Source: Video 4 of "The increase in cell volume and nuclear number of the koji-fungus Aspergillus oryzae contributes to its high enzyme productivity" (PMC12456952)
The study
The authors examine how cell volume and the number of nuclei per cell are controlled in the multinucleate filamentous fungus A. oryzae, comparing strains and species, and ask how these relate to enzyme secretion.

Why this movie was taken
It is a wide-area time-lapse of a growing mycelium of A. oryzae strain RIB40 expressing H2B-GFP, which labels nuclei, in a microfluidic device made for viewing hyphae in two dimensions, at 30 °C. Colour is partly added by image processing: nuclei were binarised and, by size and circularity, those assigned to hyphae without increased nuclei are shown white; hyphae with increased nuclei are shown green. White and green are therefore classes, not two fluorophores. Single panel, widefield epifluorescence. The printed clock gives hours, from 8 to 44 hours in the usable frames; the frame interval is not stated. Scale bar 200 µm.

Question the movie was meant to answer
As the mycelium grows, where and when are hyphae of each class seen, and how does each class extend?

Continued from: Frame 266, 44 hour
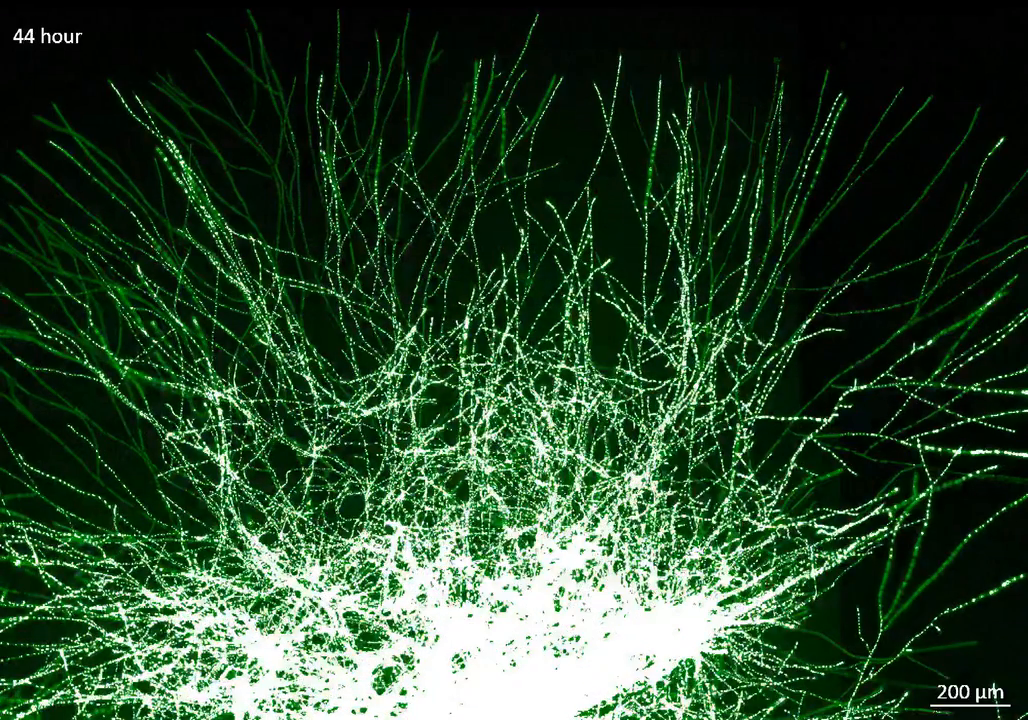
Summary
*Aspergillus oryzae* extends its hyphae at the tips, branches behind them, and carries many nuclei in shared cytoplasm; H2B-GFP shows only those nuclei. At 8–12 hours, the visible hyphae carry single-file nuclei of the ordinary class, and their leaders advance about 50–75 µm per hour. Leaders then slow as branching increases. A hypha entering from below by 16 hours reads as increased-nuclei at 17 and has an arm by 18. From about 20 hours the class also appears at separate places, including on laterals that were ordinary before, while neighbouring laterals stay ordinary. By 27 hours the old leaders have nearly stopped, and by 32 increased-nuclei tips, advancing 60–70 µm per hour, form much of the edge. From 37 to 44 hours, both classes advance in a broad arc while branches pack the interior until overlap hides single nuclei. Several increased-nuclei hyphae come to read as ordinary behind their tips from about 31 hours. Nuclear division must supply this growth, but individual divisions aren't resolved. Supply of vesicles and cytoplasm, or the state of each tip compartment, may decide which tips grow; neither was labelled.

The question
Partly answered. Ordinary hyphae found the visible colony (8, 12 hours), then provide much of the fill-in. Increased-nuclei hyphae appear from 17 hours, first behind the edge, at several sites by 20–22, and along both flanks of the margin at 37 and 44. From about 17 to 32 hours they usually extend faster: roughly 40–80 µm per hour against 35 or less for most ordinary leaders, which fall almost to zero after about 26 hours. A very bright right-hand row, drawn as ordinary at 22 hours, and later one of its arms also extend fast. Later, rates overlap, but at least one fast ordinary tip continues a formerly increased-nuclei hypha. The 27-hour frame best shows where the classes lie; speeds require the intermediate frames. Class can flicker from hour to hour and shifts with image brightness. Causation, origins outside the field, and class in the saturated interior remain unresolved.

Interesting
1. Ordinary leaders stall by about 27 hours with open ground ahead, while neighbours pass them by 31–32. Their tips may have lost growth supply to other apices, but in *A. niger* apical compartments sustain their own growth when cut off from those behind (PMC5519613), so the fault may lie in the tip compartment. The stall is clear, the cause a guess. Imaging labelled secretory vesicles and Spitzenkörper, or severing competing branches by laser, would test it.

2. Laterals on one stretch behind the central leader diverge around 23–25 hours: some join the increased-nuclei class and elongate, while a longer one between them barely grows. Control by compartment could isolate them; in *A. oryzae* and *A. niger*, Woronin bodies plug septa and keep hyphae different (PMC6972715). Moderately sure of the divergence. Counting nuclei per volume at higher magnification, with septa and mitoses labelled, would separate a real switch from a threshold effect.

3. Always-ordinary hyphae reach about 70 µm per hour early, so rapid extension does not seem to require the increased-nuclei class. The 75–80 µm per hour of ordinary-class tips at 44 hours is weaker evidence, because at least one was in the other class at 32. A hypha whose tip visibly thickens at 39–40 hours does not speed up at once. Fairly sure of the speeds, less of class. Tracking tips with a cytoplasmic marker, and altering nuclear number experimentally, would test this.

